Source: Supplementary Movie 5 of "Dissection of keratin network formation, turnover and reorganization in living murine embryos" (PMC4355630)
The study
The authors made a knock-in mouse in which the keratin 8 gene carries a yellow fluorescent protein (YFP) tag at its end, so that keratin, an intermediate filament protein of epithelial cells, can be filmed at its natural expression level. They use it to follow keratin in living tissues and pre-implantation embryos.

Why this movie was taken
It is part of the description of keratin in early development. One free-floating homozygous knock-in embryo, flushed from the oviduct at day E2.5, is filmed from the 8-cell stage in culture medium at 37°C. The only marker is Krt8-YFP; contrast appears inverted, so darker means more fluorescence. Single panel, confocal; the methods describe z-stacks with 1 µm steps through about half the embryo, shown as maximum projections. No brightfield channel is visible in the frames supplied. One image every 30 min, printed clock (h:min) from 00:00 to 20:30; many file frames are repeats. Scale bar 20 µm.

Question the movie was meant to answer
Does Krt8-YFP fluorescence change during this period of development, and if so when, where in the embryo and in what form?

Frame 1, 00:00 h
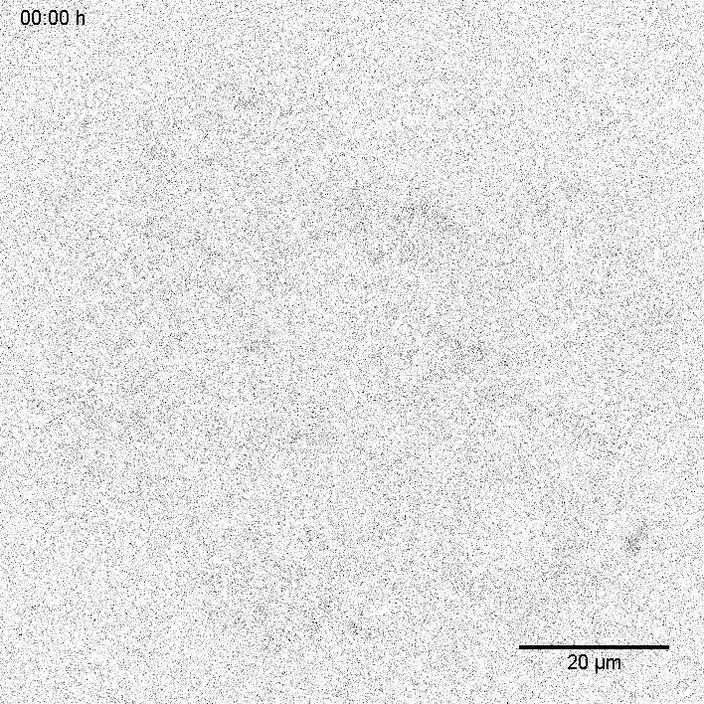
The embryo is a ball of eight blastomeres, each still able to contribute to either of the first two lineages. From other work on mouse embryos, these cells compact by E-cadherin adhesion, acquire an apical-basal polarity, and over the next divisions sort into outer cells, which become the trophectoderm epithelium, and inner cells, which form the inner cell mass. Keratin 8 belongs to the outer programme: it pairs with a type I partner, chiefly keratin 18, and the heteropolymers bundle into filaments that anchor at desmosomes and help the trophectoderm withstand the pressure of the blastocyst cavity. Because YFP is fused to keratin 8 at its own locus, and both alleles carry it, the signal reports how much endogenous protein has accumulated and whether it has assembled.

At the start, the blastomeres hold no assembled keratin 8 that can be seen. They are only slightly brighter than the medium, as a very faint, patchy haze spread over most of the field, roughly 80 to 90 µm across, which suggests loosely packed cells. Autofluorescence is the simplest source, but the gene is probably not silent: other work reports Krt8 transcripts from E1.5 and diffuse keratin 8 aggregates at the 8-cell stage (PMC9751397). Neither filaments nor cell borders stand out, and cells cannot be counted. The experiment now asks when keratin appears above this background, in which cells, and in what form.

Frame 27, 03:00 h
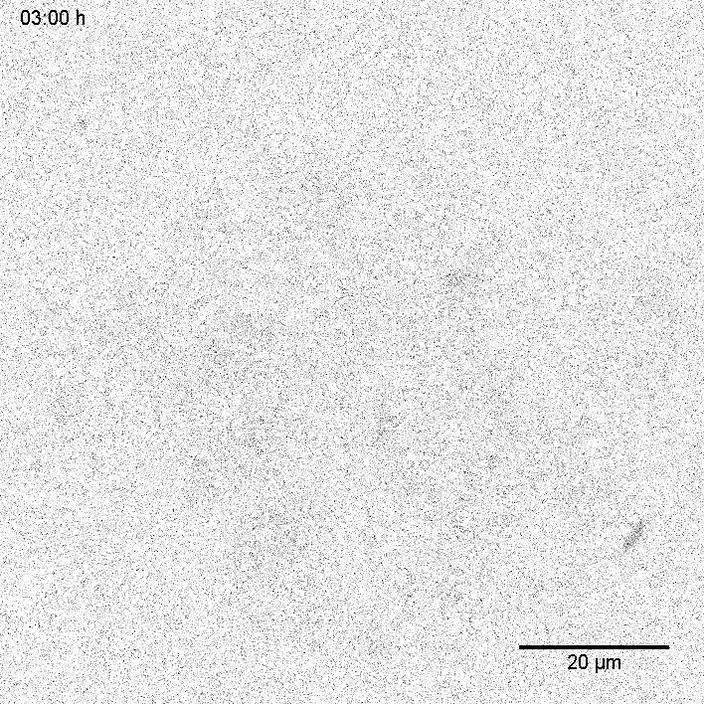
The blastomeres appear to be drawing together, while keratin 8 shows no measurable build-up. Their faint haze, spread over most of the field in the first hour and a half, narrows to a mass about 65 µm across by 03:00, with a still ragged edge. Its overall strength does not rise. This fits the start of compaction, when E-cadherin adhesion and cortical tension press blastomeres together, although drift or turning of the free-floating embryo could add to it. The patches shift, and no filament, network or sharp cell outline emerges. One weak speck may persist from about one hour, drifting slightly, but it does not grow; it could be a tiny keratin particle or an autofluorescent inclusion. The short streak that stays put near the edge of the field is not part of a keratin network, since the embryo moves without it.

The delay fits a protein that must first accumulate. Keratin 8 and its type I partner have to reach a sufficient level before filaments can assemble, and YFP needs time to mature, so low-level translation could already be under way unseen. Polarisation would be invisible with this marker, so the flat signal does not mean that development has stalled.

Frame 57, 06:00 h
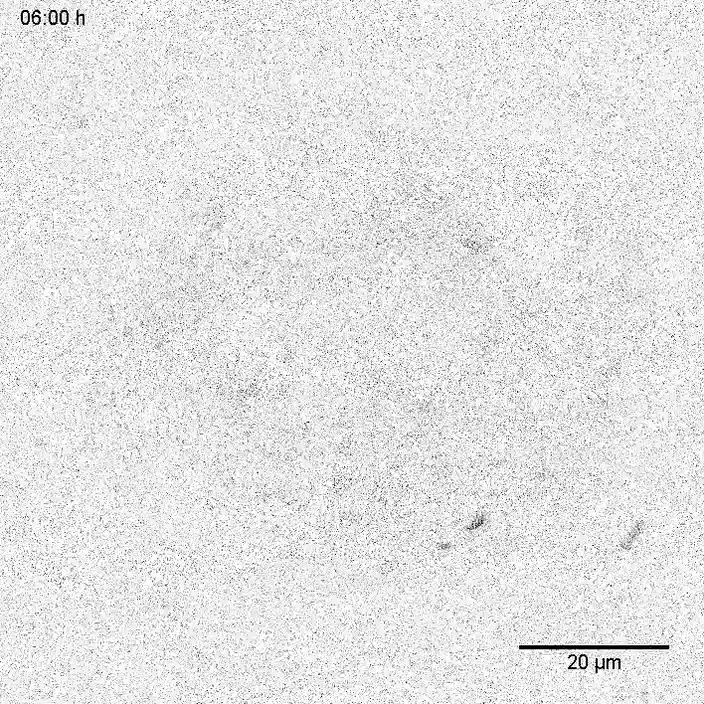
The embryo is completing its contraction into a compact ball, probably compaction, and still has no keratin network. By 05:30 to 06:00 its haze ends at a sharper margin and fills a rounder mass just over 60 µm across, with paler patches inside. The haze is slightly denser than before, but its total over the field has not risen, so crowding of the cells can explain most of this without new keratin 8.

Compact fluorescent particles also turn up more often. Between 03:30 and 06:00 small flecks appear at different places, mostly in the half of the embryo nearer the fixed streak. The two strongest are single-frame events: one at 03:30 beside the streak, outside the main mass and so probably debris, and one 2 to 3 µm long at 06:00 with a fainter companion. None can be followed with confidence from one time point to the next, and none sends out a filament, so they do not show keratin assembling steadily at one site. They could be early keratin aggregates, autofluorescent inclusions or loose debris passing through the imaged volume. If keratin 8 is being made, its amount is probably still too low to sustain visible bundles.

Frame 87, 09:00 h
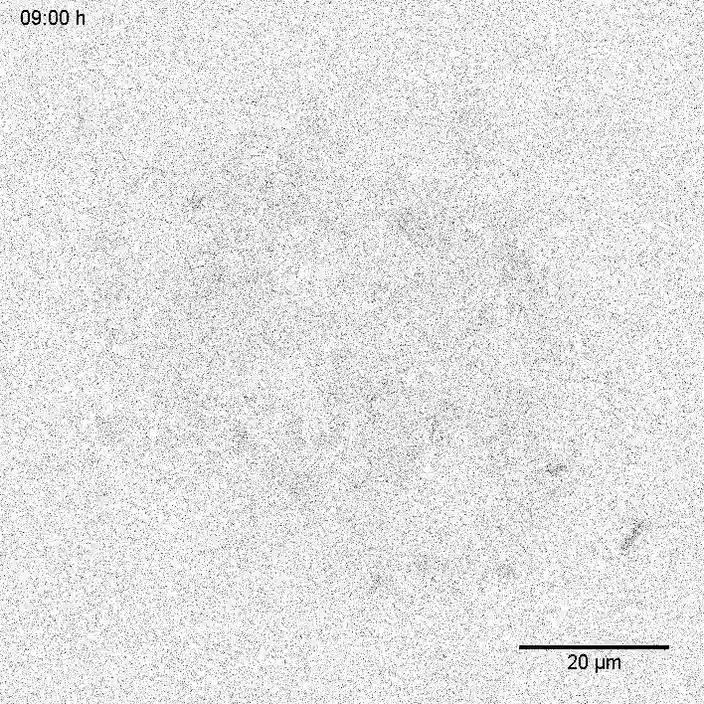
The compacted embryo may now be starting to add diffuse keratin 8, but it still has no network after nine hours. From about 07:00 the haze inside its roughly 60 µm outline is slightly stronger, most clearly toward the middle, and its total is about a tenth to a fifth above that of 04:30 to 06:30. The increase is small and uneven between time points, and rising autofluorescence would look the same. It agrees in timing with the authors' own reading, which places the first diffuse cytoplasmic fluorescence around compaction, near 7 h.

The strong fleck of 06:00 is gone by 06:30. One or two faint specks nevertheless recur along the same stretch of margin, within a few micrometres, at most time points up to 08:30, and other flecks come and go. None brightens steadily or extends a filament. A growing keratin assembly would be expected to enlarge, so these are more likely small stable particles or inclusions shifting as cytoplasm or the whole embryo moves. The blastomeres probably remain below the level needed for visible bundles.

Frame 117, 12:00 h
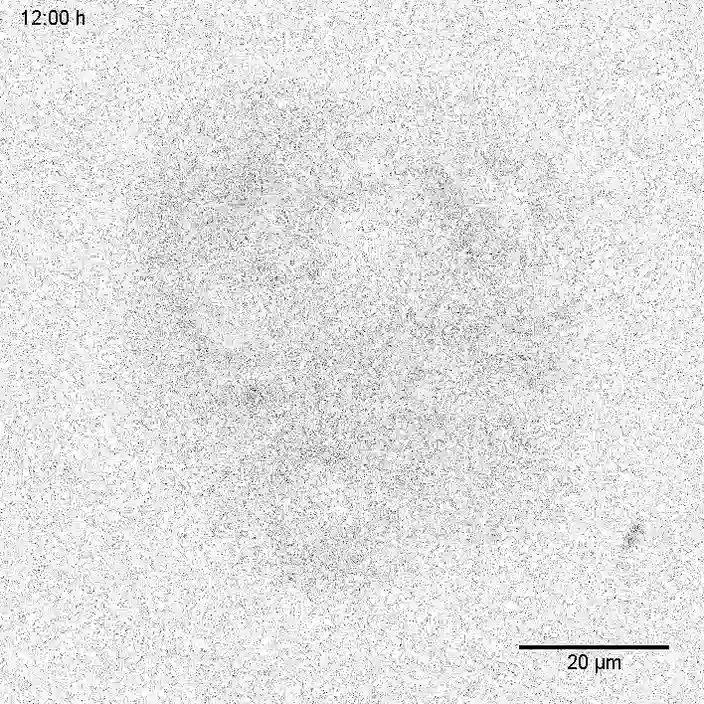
The blastomeres are probably now building up a dispersed pool of keratin 8. The haze strengthens gently across the whole embryo from about 10:00, then by about a third between 11:30 and 12:00, so that it is nearly twice as strong as at 09:00. It marks out a mass about 60 µm across, while the surrounding medium stays as pale as before. That argues against a simple detector change, though rising autofluorescence is not excluded.

The haze surrounds about four pale round areas, mostly 10 to 12 µm wide, clearest from 10:00 to 11:30. They are probably nuclei, which exclude cytoplasmic keratin, and their shifting positions suggest that cells move or divide, or that the embryo turns. Denser patches near the periphery come and go without becoming bundles. One compact particle at 11:30 probably persists, weaker, at 12:00, but extends no filament.

Keratin therefore seems to be accumulating ahead of any visible network, as unassembled subunits or filaments too short and thin to resolve. Enrichment in outer cells is not yet evident.

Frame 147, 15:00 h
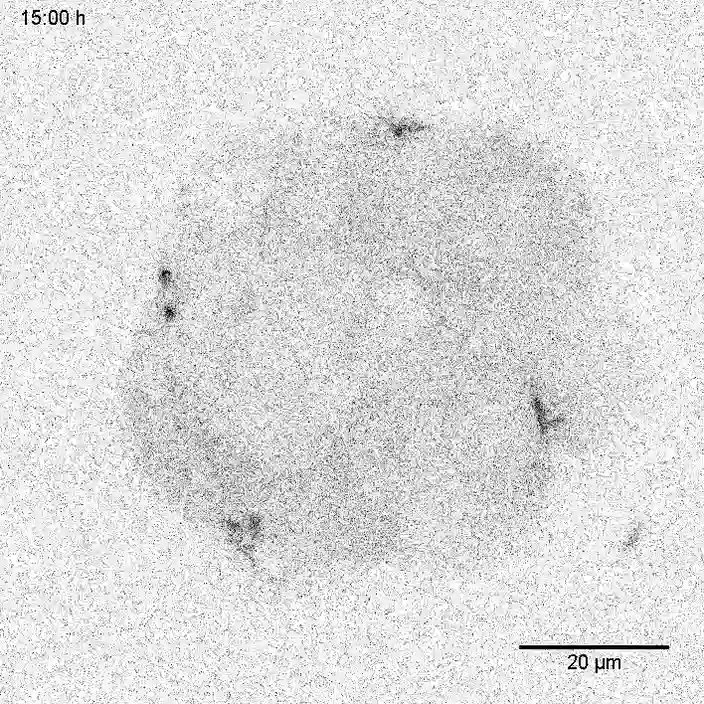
The embryo has begun assembling keratin 8 into compact structures at its surface, the first convincing sign of filament assembly. A short bar appears at the margin at 13:00 and condenses into a brighter knot by 13:30. None is seen there at 14:00, then a faint bar returns at 14:30. At 15:00 a marginal knot is present alongside three other clusters: a pair of dots, a small triangular group and a forked streak about 6 µm long. Because the embryo shifts between time points, the 13:00 and 14:30 bars may not be the same structure.

The soluble or finely dispersed pool grows by about three quarters over the same three hours and fills a more sharply bounded mass, so synthesis outpaces local assembly; the compact structures carry only about 3% of the signal. Peripheral placement suggests nucleation in outer cells, the prospective trophectoderm. The separated sites may lie near cell contacts, where desmosomal proteins could seed filaments. No junction marker shows this here, but in other Krt8-YFP embryos the first dots form at cell borders in the morula, and such puncta lie beside desmoglein 2 in blastocysts (PMC7010626). The branched shapes suggest short bundles, not yet a network linking the sites.

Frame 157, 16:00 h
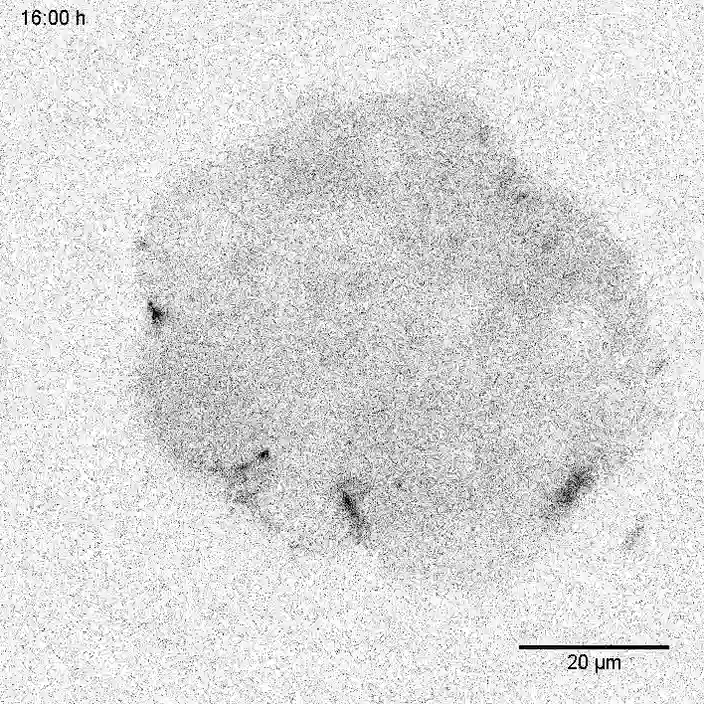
The outer blastomeres are extending keratin 8 from isolated knots into longer bundles. At 15:30 a curved bundle of roughly 15 µm runs just inside the margin, and a thin strand of similar length follows the edge beside the former triangular cluster. By 16:00 that cluster is a small fan of strands, one ending in a dense dot, and a rod of about 7 µm lies nearby. The bundles remain separate.

Some deposits sit where neighbouring cells meet: at 15:30 the thickest clump and a pair of faint specks lie in clefts between bulging cells. This strengthens the idea that contacts seed or anchor keratin, though desmosomes are not marked.

Not all assemblies persist. One marginal bundle is gone by 16:00, and the long arc is replaced by a shorter, broader bar. Disassembly, bundling or rotation out of the imaged half could each explain this. Cell division may contribute: the cells bulge apart at 15:30 and flatten together again by 16:00, and the clearest pale discs are now only 6 to 8 µm wide, as expected of newly formed nuclei. The diffuse pool meanwhile rises by over a quarter in one hour, so the losses do not reflect a shortage of keratin.

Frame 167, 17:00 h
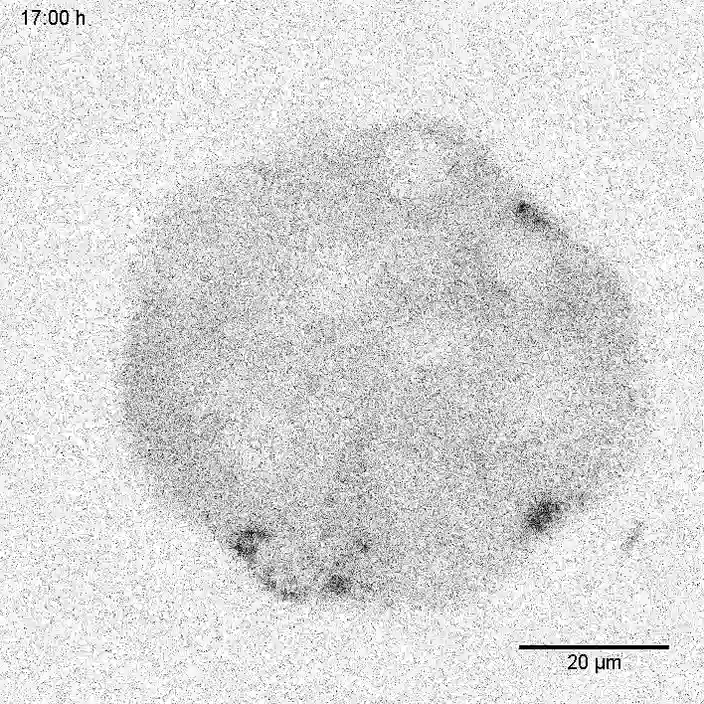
The outer blastomeres keep adding keratin 8 at a few edge sites while remodelling it at others, so the network is still local and unstable. The best evidence for growth at a contact is the cleft between two bulging cells: its faint specks become a small cluster by 16:30 and a denser knot with a short tail along the margin by 17:00. The thick bar at another marginal site persists and becomes a more compact clump.

Elsewhere bundles are short-lived. The rod lies as a curved bundle along the edge at 16:30, and the fan is reduced to little more than a dot. By 17:00 clumps and fine granules partly surround a paler area about 15 µm wide, possibly one cell. Filaments may have fragmented or regrouped, perhaps as a cell rounded up, but embryo rotation could also swap structures. The isolated knot on the opposite flank is almost gone by 16:30.

The diffuse pool persists around pale, probably nuclear areas.

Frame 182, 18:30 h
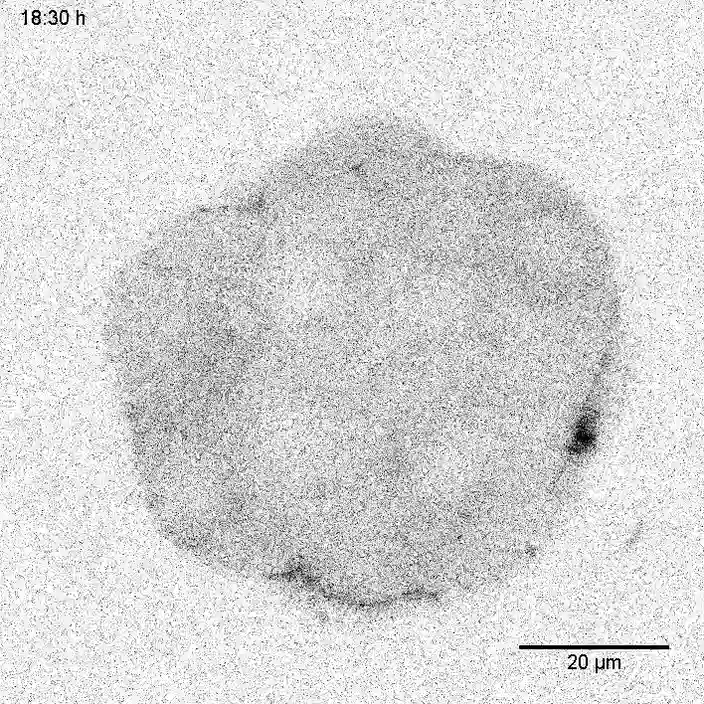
The outer blastomeres are joining scattered keratin 8 into continuous bundles along cell edges. The clumps and granules that partly surrounded one paler cell at 17:00 give way by 17:30 to a curved bundle lining its bulging outer margin. At 18:00 this runs between two denser knots, probably at contacts with neighbours, and by 18:30 it is a flatter strand just over 20 µm long. This supports regrouping of granules over simple loss, and suggests bundles spanning between attachment sites, though no junction marker is present.

The brightest clump persists throughout, becoming denser and by 18:30 extending a thin strand along the margin. The embryo turns only modestly, so this clump can be followed; it probably draws on the diffuse pool, which remains. A new fine strand also appears beside another cleft by 18:30.

The cleft knot that had grown until 17:00 is missing from 18:00, through disassembly or tilting out of the imaged half. The bundles still do not form a network across the embryo.

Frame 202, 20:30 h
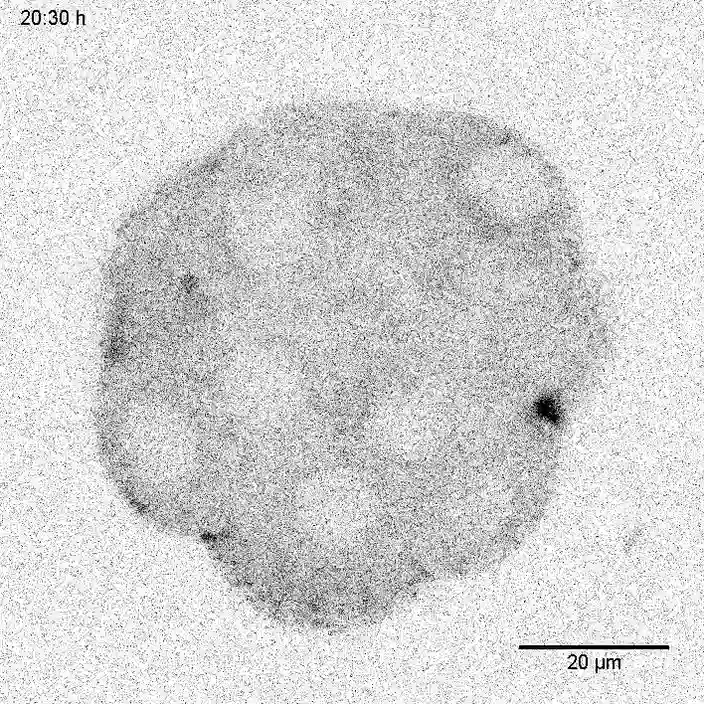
The outer blastomeres now hold their assembled keratin 8 mainly as compact knots at cell contacts, while the bundles between them come and go. The 20 µm strand is lost within 30 minutes, yet the knot at one end stays in its cleft to 20:30 as the cell bulges outward; the other end fades. The strand may have disassembled, or spread too thinly to resolve as its surface stretched or tilted.

The brightest clump sends strands along the margin in both directions by 19:30, then is a dense knot in an indentation between two cells at 20:30, suggesting bundles retract into or detach from a stable, probably junctional, focus. Fainter deposits appear on the opposite flank.

The diffuse pool still carries about 97% of the signal. It surrounds about seven sharp pale discs 8 to 11 µm wide, probably interphase nuclei; about four showed in the imaged half at 10:00 to 11:30, so cells have probably divided since. The pool is roughly 40% denser on one flank, hinting at unequal expression. So keratin 8 rises as haze, perhaps from about 7 h and clearly from 10:00, and assembles peripherally from about 13:00, but the assembled share has not grown since about 15:30, and by the end there is neither an embryo-wide network nor a clear blastocyst cavity.

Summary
The blastomeres must accumulate keratin 8 and a type I partner before they can build filaments, and Krt8-YFP reports both the pool and its assembly. From 00:00 the embryo shows only faint haze, perhaps autofluorescence, and transient flecks (as at 06:00). This haze contracts from most of the field to a sharp-edged mass about 60 µm across by 05:30 to 07:00, probably compaction. A slight rise follows from about 07:00; from 10:00 haze clearly strengthens around pale areas, probably nuclei, and it increases most steeply from 11:30 to 16:00. From about 13:00, and clearly by 15:00, compact knots and short forked bundles form at the periphery, probably in outer, prospective trophectoderm cells. Between 15:30 and 18:30 bundles up to about 20 µm long extend along cell margins, while others vanish or regroup. By 20:30 a dense knot sits in an indentation between two cells, with weaker deposits elsewhere. Probably the pool feeds local assembly and contacts anchor it. The embryo ends without an embryo-wide network or a clear blastocyst cavity.

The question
Krt8-YFP fluorescence does increase, in two forms. Diffuse cytoplasmic signal rises throughout the embryo, perhaps from about 07:00 (the authors' own estimate) and unmistakably from 10:00: nearly twofold from 09:00 to 12:00 and about fivefold by 20:30. Compact signal appears at the margin from about 13:00: four separate clusters at 15:00, clumps and granules at 17:00, and one dominant knot with fainter deposits at 20:30. It never exceeds about 4% of the total. The movie answers clearly that fluorescence changes, and roughly when. It answers only partly where and in what form, because it covers one embryo, about half its depth, without membrane, junction or lineage markers. Autofluorescence may contribute to the early haze, and rotation limits tracking of individual structures.

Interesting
The clear diffuse rise precedes convincing assembly by about 3 hours, and the assembled amount then levels off from about 15:30 while the pool keeps growing. Keratin 8 may need a threshold concentration, and nucleating sites or partner may then become limiting. Confidence in the order is moderate, in the cause low. Wild-type embryos would control for autofluorescence; photobleaching recovery and keratin 18 staining would test the pool's mobility and partner supply.

Marginal knots seem to outlast the bundles between them, and several lie in clefts between cells. Contacts may nucleate or anchor keratin, as in later Krt8-YFP embryos, where puncta lie beside desmoglein 2 (PMC7010626). Confidence is moderate for position, low for mechanism. Imaging with E-cadherin and desmoplakin markers, then depleting desmoplakin, would test this.

Assembly begins at a few separated sites, and haze is about 40% denser on one flank by 20:30. Outer cells may differ in expression or timing; cell-to-cell variability of keratin 8 and 18 before inner and outer cells separate has been reported (PMC9751397). Confidence is low, since thickness and orientation also affect projected signal. Full-depth imaging with membrane and nuclear markers, lineage tracing and CDX2 staining would test it.

Cells bulge around 15:30, and the imaged half shows about four nuclei before and seven after, so division probably overlaps the first assembly. Bundle turnover may partly be mitotic; the authors' later-stage films show diffuse signal rising and the network fragmenting in dividing cells. Confidence is low; a chromatin marker would test it.

